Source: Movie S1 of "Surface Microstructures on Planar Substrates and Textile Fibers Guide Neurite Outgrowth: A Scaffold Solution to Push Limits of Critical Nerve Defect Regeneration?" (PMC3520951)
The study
The authors place small reaggregates of embryonic chicken spinal cord neurons on or near materials with different surface shapes, follow individual growth cones by time-lapse imaging, and measure their speed and direction. Materials include flat chips with or without ridges, and textile fibers with or without laser-cut grooves.

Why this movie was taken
It is the example for an unstructured polyethylene terephthalate (PET) fiber, 50 µm in diameter, with no laser grooves, coated with poly-D-lysine and laminin. A companion movie shows a grooved fiber. Some neurons were transfected with a plasmid for a red fluorescent protein (DsRed variant), so red shows the transfected cells and their neurites; untransfected cells are not labelled. Single panel, confocal laser scanning microscope, 37°C. One picture every 5 min, stated as 12 h of growth; the file repeats frames, and the number of distinct ones (about 109) is fewer than this implies. No clock or scale bar is visible in the first and last frames.

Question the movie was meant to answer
How do neurites and their growth cones move over time on a fiber without grooves, and in which directions?

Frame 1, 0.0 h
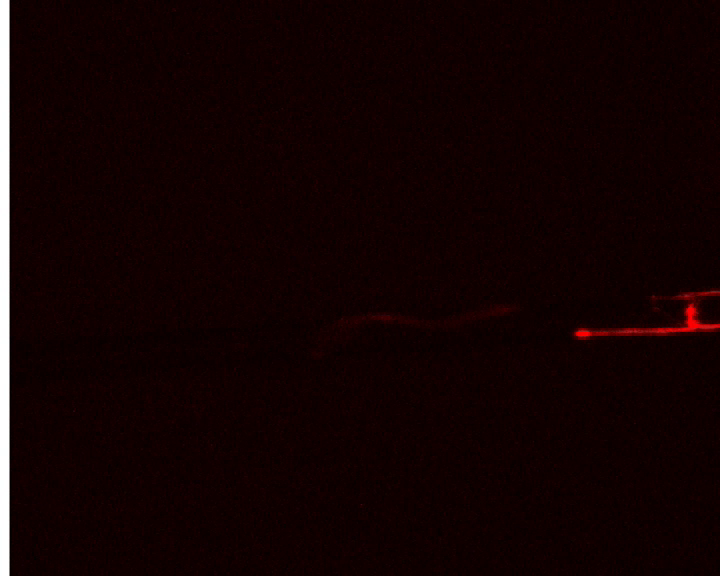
Spinal cord neurons from a chick reaggregate are extending neurites along a smooth 50 µm PET fiber, and the DsRed-type reporter fills only the transfected ones, so unlabelled neighbours may share the surface unseen. Each neurite is led by a growth cone. From other work, its actin-rich edge probes the substrate, integrins grip laminin, and this adhesion lets actin flow be converted into forward pull while microtubules and new membrane lengthen the shaft behind. Without grooves, the remaining shape cue is the cylinder itself: a path along the axis is straight, whereas a path around it forces the neurite to bend. The experiment asks whether growth cones still hold to the axis or wander.

At the start, one well-labelled neurite already runs nearly straight along the fiber, whose outline is just visible as a faint dark band. It ends in a small, compact swelling, probably a growth cone with little spread. Behind it, a short process runs crosswise toward a second, roughly parallel neurite with a fainter, thin tip; it could be a branch or a crossing neurite. Farther ahead lies a dim, wavy process, perhaps a neurite out of focus on another part of the curved surface. So axial and non-axial courses coexist, but a single frame cannot show movement.

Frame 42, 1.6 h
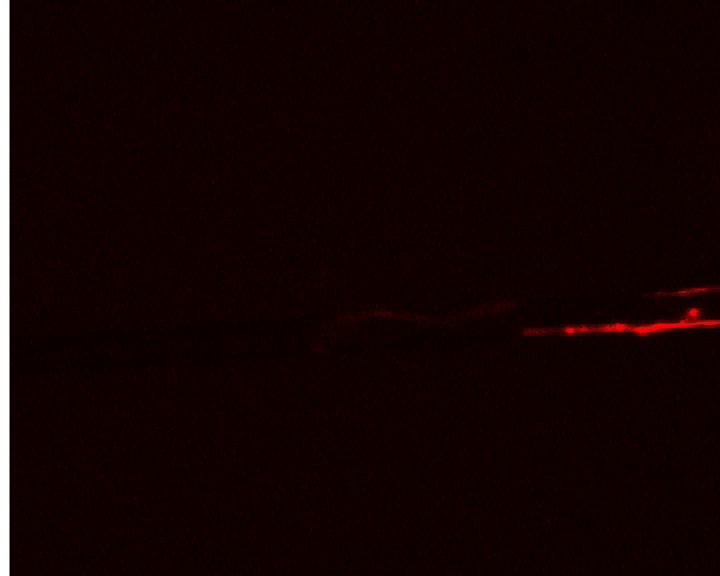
The leading neurite elongates along the fiber axis by about one and a half fiber diameters, judged against the faint fiber outline, but nearly all of this gain comes in the first 0.4 h. Its tip then slips back by about half a diameter and cycles, repeatedly extending and withdrawing over a similar distance without turning. The compact terminal swelling gives way to a slender, fainter tip with beads behind it, so the growth cone is probably consolidating its rear into shaft while a thin leading part explores and fails to hold.

The crosswise process lets go: it pulls away from the second neurite by about 0.4 h and shortens into a rounded knob beside the main shaft, as a retracting branch would when adhesion fails and actomyosin tension wins. At the same time a thickening starts near its base and moves forward along the shaft, by about one and a half diameters. This could be cytoplasm and membrane moving forward, or another labelled neurite following the first one.

The second neurite's tip stalls, and the wavy process keeps its shape and place, so it shows no sign of active growth. Growth is thus selective, with the axial neurite extending as the crosswise one withdraws.

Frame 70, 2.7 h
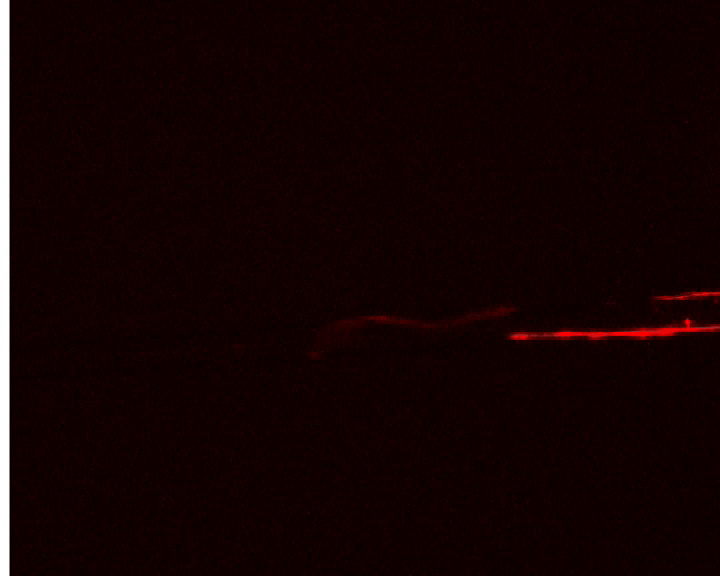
The leading neurite pauses, refills its tip, then resumes growing along the fiber axis. Its end barely advances until about 2.3 h, while labelled cytoplasm gathers there and a compact, bright swelling replaces the faint, slender tip. The swelling then moves forward, for a net gain of about half a fiber diameter. In other growth cones, such pauses let microtubules and organelles enter the newly explored region before the edge advances again; that probably applies here, though the label shows only volume.

The knob left by the crosswise process shrinks to a small spike, so its membrane and cytoplasm are probably returning to the shaft. The large thickening ahead of it now holds its place, so its earlier advance was not sustained.

The second neurite's bright end stays put, but a very dim spot appears ahead of it from about 1.9 h and moves forward along the same line, until by 2.7 h it lies well over one fiber diameter beyond. This is probably a thin or out-of-focus distal tip that is still growing, so the neurite is not simply stalled. The wavy process keeps its shape; its late brightening coincides with a focus change across the fiber and is not growth.

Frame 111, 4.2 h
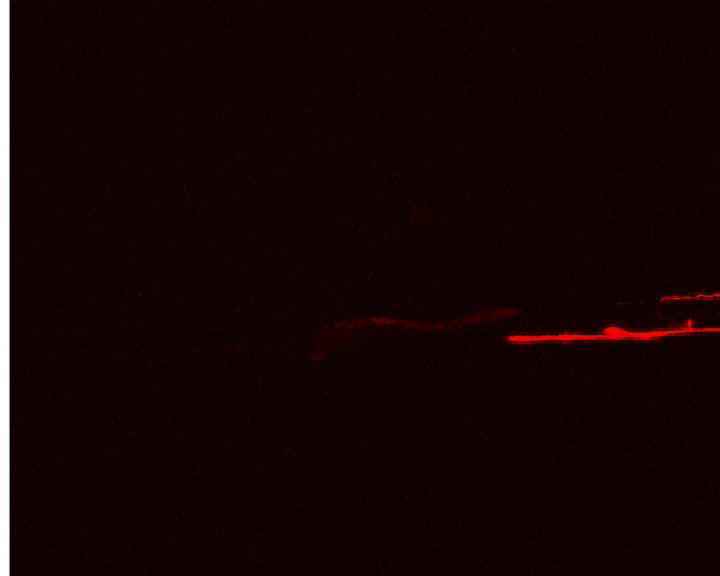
The leading neurite stops making steady headway and cycles at its tip. A faint, slender extension probes ahead at 2.9 h, is lost by 3.2 h, and the tip slips farther back until about 3.6 h. It then regrows, probes again and ends only marginally ahead of where it began, still on the fiber axis. Probably the new adhesions on laminin failed before microtubules could stabilize the extension.

A swelling bulges from the shaft's flank at about 3.3 h, at the front of the thickening that had been holding its place, and then rounds up and creeps forward by roughly half a fiber diameter by 4.2 h. A separate small bud beside the residual spike fades meanwhile without travelling forward. The swelling moves at under 1 µm/min, slower than the 2–3 µm/min of the growth-cone-like actin waves described in hippocampal neurons (PMC5741660), so a wave is possible but not favoured. Its sideways bulge also fits a second labelled growth cone using the first neurite as its track; volume label alone cannot decide.

The second neurite's bright end stays in place while its dim distal tip drifts back slightly, and the wavy process again shows no growth.

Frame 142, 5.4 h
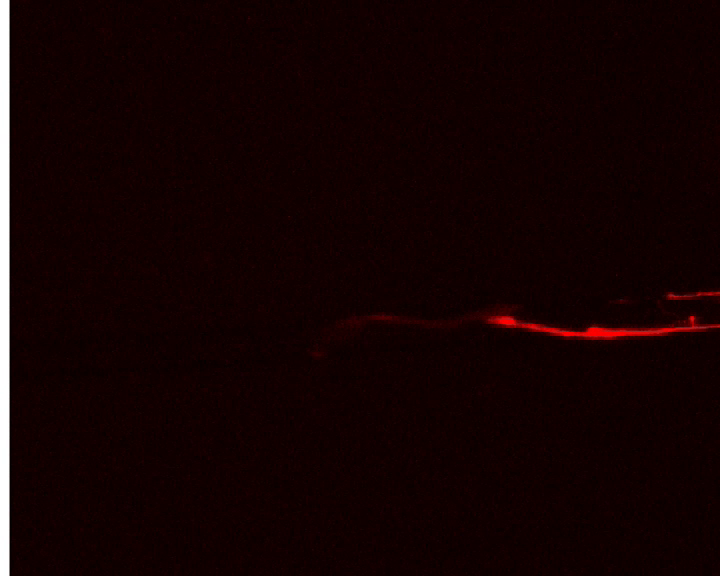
The leading neurite changes course: its growth cone leaves the straight path it had kept along one edge of the fiber and swings across the surface, toward the wavy process near the opposite edge. Until about 5.0 h it only cycles, with the tip creeping forward, slipping back by 4.8 h and swelling. By 5.4 h it has moved sideways over more than half of the fiber's visible width and pushes a fainter tip along the near end of the wavy process, for a small net axial gain.

The distal shaft sweeps across with the tip and bends just ahead of the flank swelling. This segment was therefore probably loosely attached and was pulled by new adhesion at the front, while the shaft farther back held. The growth cone may have contacted the wavy process and begun to follow it, as neurites do through cell-adhesion molecules; overlap at different depths remains possible.

The flank swelling flattens into an elongated thickening but keeps creeping forward, and the small bead ahead of it disappears by 5.4 h. Material spreading into the shaft and a second growth cone both remain possible. The second neurite's bright end withdraws slightly, and a dim, thin strand runs obliquely from it toward the main shaft, so the two may already be linked.

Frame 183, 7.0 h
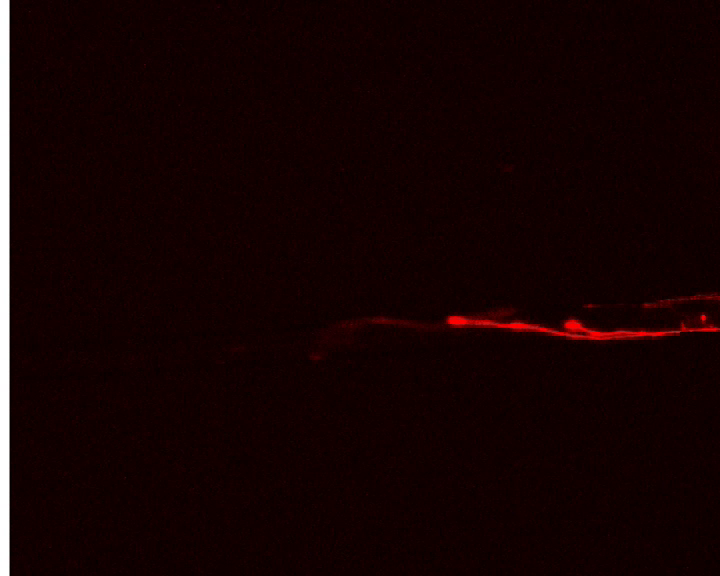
The leading neurite resumes growth after another pause. Its growth cone loses the faint tip by 5.7 h, fills into a blunt swelling and slips back until about 6.0 h, then advances steadily by nearly two fiber diameters, leaving a thickening behind. It heads largely along the axis again but does not return to its old line: it stays near the opposite edge of the fiber, so the veer shifted its track lastingly. The near end of the wavy process now lies beside the shaft while the tip runs straight across its next part, which weakens the idea that the neurite was tracking it.

The flank thickening becomes a distinct knob by 6.2 h and creeps forward more slowly than the leading tip, with two parallel strands visible behind it. A second growth cone, from a fasciculating neurite or a branch, therefore fits better than material spreading into the shaft.

The second neurite also revives. Its dim distal tip brightens and advances by about one fiber diameter after 5.5 h, and from about 6.7 h its blunt end puts out a thin process along the same line. A short spike also appears near the old branch site, perhaps exploratory.

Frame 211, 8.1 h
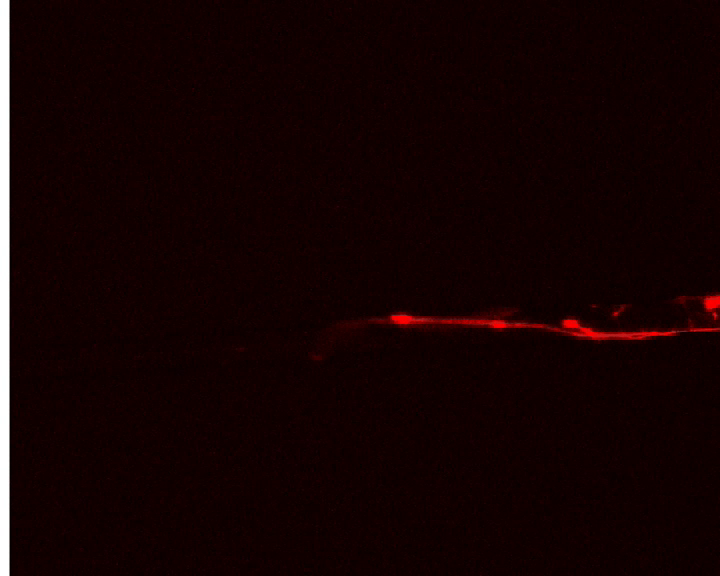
The leading neurite continues its steadiest run of growth yet, with its growth cone advancing continuously by about two fiber diameters, at a nearly constant or slightly falling rate. The tip stays compact, and the segment behind it is nearly straight, as expected if it pulls on well-anchored laminin contacts while the shaft lengthens. Its path still slants gently off the axis, so that by 8.1 h the tip reaches the fiber edge opposite the one it started along. It now lies over the straight part of the wavy process, roughly one diameter short of where that process bends away. Following it is therefore possible again, and the bend will test this against simple axial growth.

The thickening left behind sharpens into a bead that creeps forward much more slowly than the tip. The flank knob stalls despite its two-stranded base, so sharing the track does not ensure equal progress.

The second neurite's new process advances and swells into a compact tip by about 7.4 h, probably a growth cone, while the strand behind it fades. This tip then turns off-axis toward the main shaft and becomes a small fork, which fits filopodial probing. A large, bright body enters along this neurite after about 7.8 h, perhaps another growth cone or a migrating cell, while a thin crosswise process seems to link the two shafts nearby.

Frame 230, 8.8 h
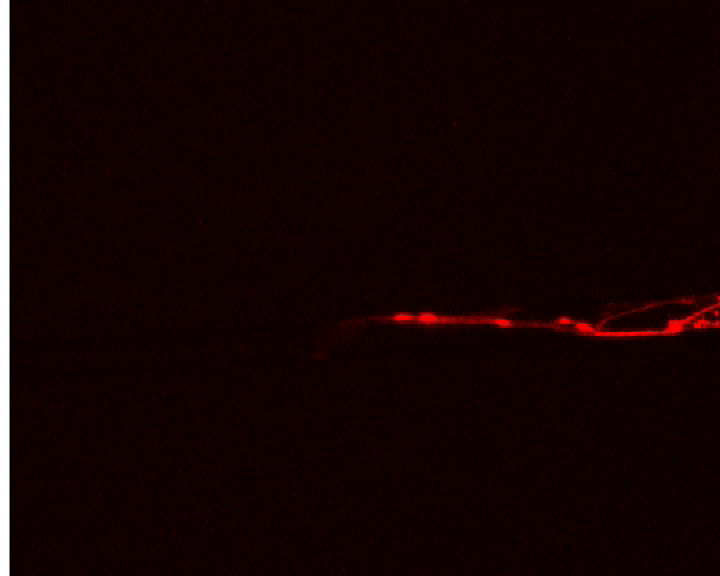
The labelled neurites are now joining one another as the leading one stops. The large body that entered along the second neurite crosses to the main shaft by 8.5 h, then moves a little farther along it, trailing a bright, slanting process. This favours a growth cone with its own neurite over a migrating cell.

Meanwhile one arm of the second neurite's fork reaches obliquely across, appears to touch the main shaft near the flank knob by 8.3 h, draws back, and by 8.8 h meets it again just behind the knob, while the axial arm fades. Both moves fit fasciculation, in which adhesion molecules such as L1 and NCAM make a neighbouring axon an attractive track, though the movie identifies no molecule and depth overlap could mimic contact.

The leading growth cone's steady run ends at about 8.2 h, still on the straight part of the wavy process and roughly one fiber diameter short of its bend, so the bend has not yet been tested. The growth cone stretches, slips back by about a third of a diameter, and separates into two beads by 8.7 h, probably because cytoplasm redistributes rearward while the tip stays anchored. The flank knob likewise divides, with a small part edging forward and the main part slipping back.

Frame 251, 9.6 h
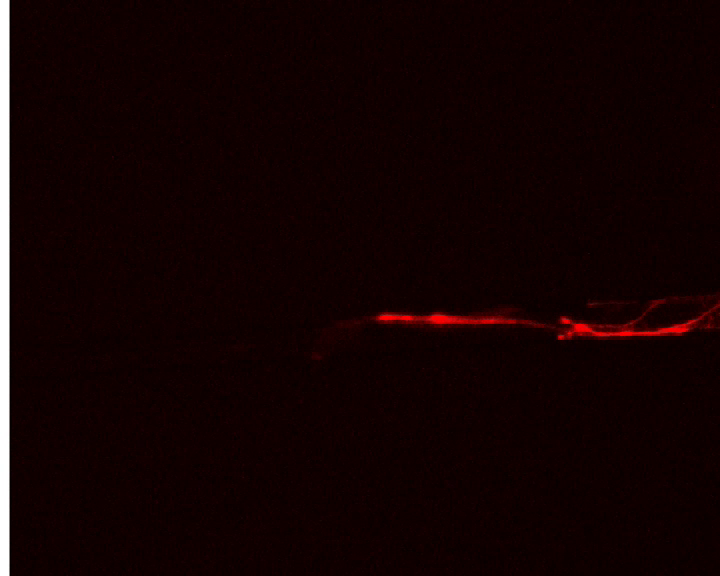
The oblique process from the second neurite appears to be zippering onto the main neurite. At 8.8 h it crosses straight to a point just behind the flank knob; from about 9.3 h it bends, and by 9.6 h its distal part lies along the main shaft, leaving a short, steep crossing farther back. In cultured axon networks, zippering occurs when adhesion between shafts outweighs the tension pulling them apart. This strengthens the fasciculation reading, although depth is still unresolved.

The body that joined the main shaft flattens into an elongated thickening, as a growth cone might when it spreads along a neighbour. The flank knob, still stalled, puts out a small protrusion on the opposite side of the shaft after 9.3 h, ending forked, probably as local exploration.

The second neurite's axial arm slowly regains a thin tip, so it was not permanently abandoned. The leading growth cone mostly holds its place, then stretches slightly forward by 9.6 h, too little to show whether it will take the bend.

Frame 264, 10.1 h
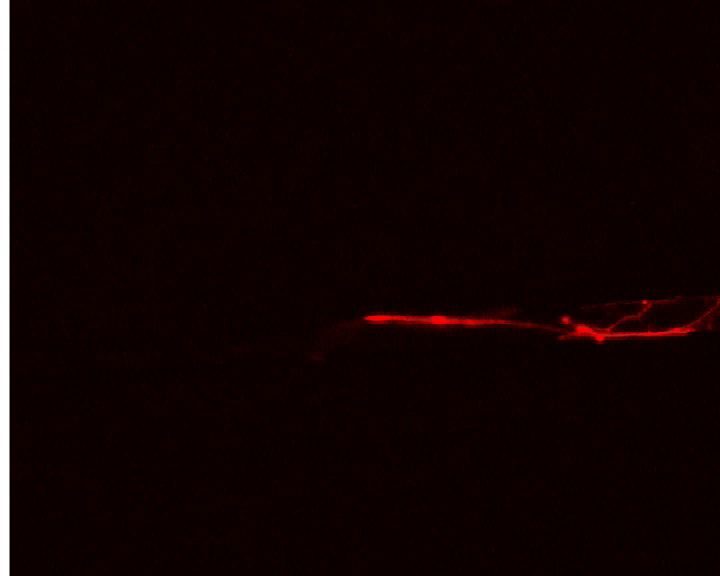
The zippering between the two neurites is partly reversing, so the earlier joining was not stable. By 10.0 h the strand lying beside the main shaft begins to peel away. By 10.1 h the oblique process crosses as a kinked line and meets the shaft closer to the flank knob, while a bright node forms where it leaves the second neurite. In cultured olfactory axons, shafts unzip when tension overcomes their mutual adhesion (PMC5478281). The node and kinks could reflect a local pull or gathered cytoplasm, but a volume label cannot tell which.

The leading growth cone resumes growth, advancing about half a fiber diameter along the axis until about 10.0 h and then holding. Its rear bead stays in place, so the segment between them lengthens as the tip stretches forward. The tip still lies on the straight part of the wavy process and has not reached its bend, so axial growth and following that process cannot yet be told apart.

The flank knob stays stalled, and its side protrusion thins and loses its bright end, either withdrawing or becoming too thin to show clearly.

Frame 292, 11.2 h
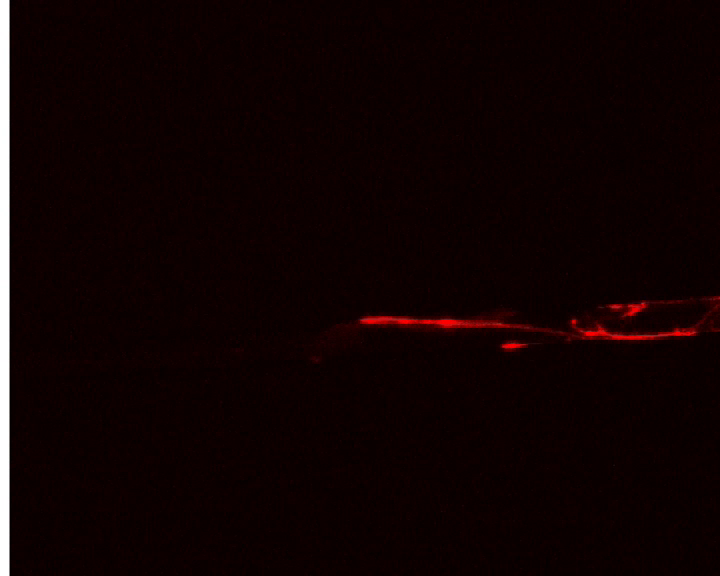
A new growth cone appears at the flank knob's side protrusion and grows along the fiber beside the main shaft. The protrusion's thin tip lengthens from about 10.6 h, becomes a compact bright body by 10.8 h, and by 11.2 h has advanced almost two fiber diameters at a fairly even pace, elongating and trailing a fine shaft. The knob flattens and shrinks meanwhile, so it probably supplies cytoplasm and membrane to this outgrowth, although a growth cone arriving along the main shaft from farther back would look similar. It keeps to the fiber edge that the leading neurite left at its veer, while the older shaft slants away across the surface. This suggests that the laminin-coated surface alone can support axial growth, although unlabelled neurites could be guiding it.

The oblique process detaches from the main shaft by about 10.5 h and shortens into a bright, irregular stub on the second neurite, completing the unzipping as tension would. The second neurite's axial arm also shortens and thickens.

The leading growth cone mostly pauses, slipping slightly before a small axial gain after 10.8 h, while its rear bead drifts backward. Its tip remains just short of the wavy process's bend.

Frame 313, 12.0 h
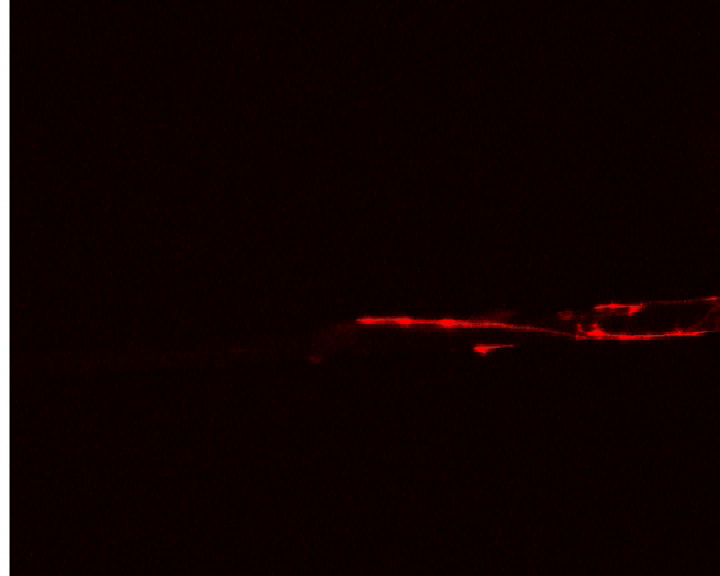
The new growth cone keeps growing along the fiber while the leading one stalls, so neurites on this smooth surface advance independently. It moves quickly until about 11.4 h, then more slowly, and its compact body becomes a wedge with a broad front and tapered rear, as a growth cone does when its edge spreads on the substrate. It holds close to one edge of the fiber, and the gap to the main shaft widens mainly because that shaft slants toward the other edge. Its trailing shaft fades from view, probably because it is very thin or out of focus.

The leading tip barely moves and keeps its beads behind it, so cytoplasm is probably being redistributed rather than spent on elongation.

From about 11.5 h, a faint patch separates ahead of the flank knob, on the side facing the second neurite, perhaps another exploratory tip. The second neurite's axial arm straightens and gains slightly, while its stub persists.

Over the movie, lasting gains were mostly axial, yet the leading neurite also crossed the fiber's whole visible width, from one edge to the other. The smooth fiber therefore permits sideways drift as well as pauses and crosswise contacts.

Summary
Transfected chick spinal cord neurons extend neurites along the laminin-coated fiber. In general, growth cones turn adhesion and actin flow into forward pull, while microtubules and membrane lengthen the shaft; the volume label shows only the resulting shape. The leading neurite grew in bouts. It advanced about one and a half fiber diameters in the first 0.4 h, as a crosswise side process let go, then mostly cycled at its tip until about 5.0 h. It veered by 5.4 h from one edge of the fiber toward the other, dragging its distal shaft onto a new line, and made its steadiest run from about 6.2 to 8.2 h, more than half of its total gain. After that it slowed sharply, beading behind the tip. It covered six to seven fiber diameters, judged from the faint outline. A flank swelling seen from 3.3 h stalled as a knob, beside which a new growth cone emerged by 10.8 h and moved ahead on its own. The second neurite's bright end made little lasting gain, though a dim distal tip advanced in spells, and its oblique process appeared to zipper onto the main shaft by 9.6 h and detached by about 10.5 h.

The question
Partly answered. On this smooth fiber, growth cones move intermittently, and their lasting gains run mostly along the axis: the leading tip's first advance and its run from 6.2 to 8.2 h, and the separate growth cone from 10.8 to 12.0 h, which kept to one edge. They are not confined to it. The leading neurite ended at the edge opposite its start, so its path slants by about 7° in projection across the whole visible width, and the oblique crossing at 9.6 h and the earlier crosswise process also ran off-axis. Most crosswise outgrowths withdrew, but the veer shifted the shaft permanently. The cause of the axial bias stays open, since curvature, unlabelled neurites and following the wavy process could all contribute. One fiber with few neurites, no grooved comparison here and uncertain timing cannot give reliable speeds or a direction distribution.

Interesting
1. The leading growth cone left its edge of the fiber for the wavy process, later ran over its straight part, and slowed about one fiber diameter before that process bends back across the fiber. The process may guide it, but the tip never passed the bend, so the test is incomplete. Confidence is low, since depth overlap or chance could explain it. Z-stacks, a label for all neurites and repeats on sparsely seeded fibers would test this.

2. The oblique process joined and then left the main shaft. Adhesion between neurites may be nearly balanced by tension, making bundles reversible, as in cultured olfactory axons (PMC5478281). I am moderately sure of the joining and parting in projection, less sure of true contact. Z-stacks and blocking L1 or NCAM would test contact and adhesion. For tension, cytochalasin is the better tool, since in those axons it promoted bundling whereas blebbistatin had no visible effect on tension.

3. The flank knob, stalled for hours, was the site where a new growth cone left the shaft. A paused growth cone or branch point may hold reserves for later outgrowth. I am fairly sure of the emergence, but unsure whether it is a branch or a second neuron's axon. Multicolour labelling with microtubule and actin reporters would distinguish these.

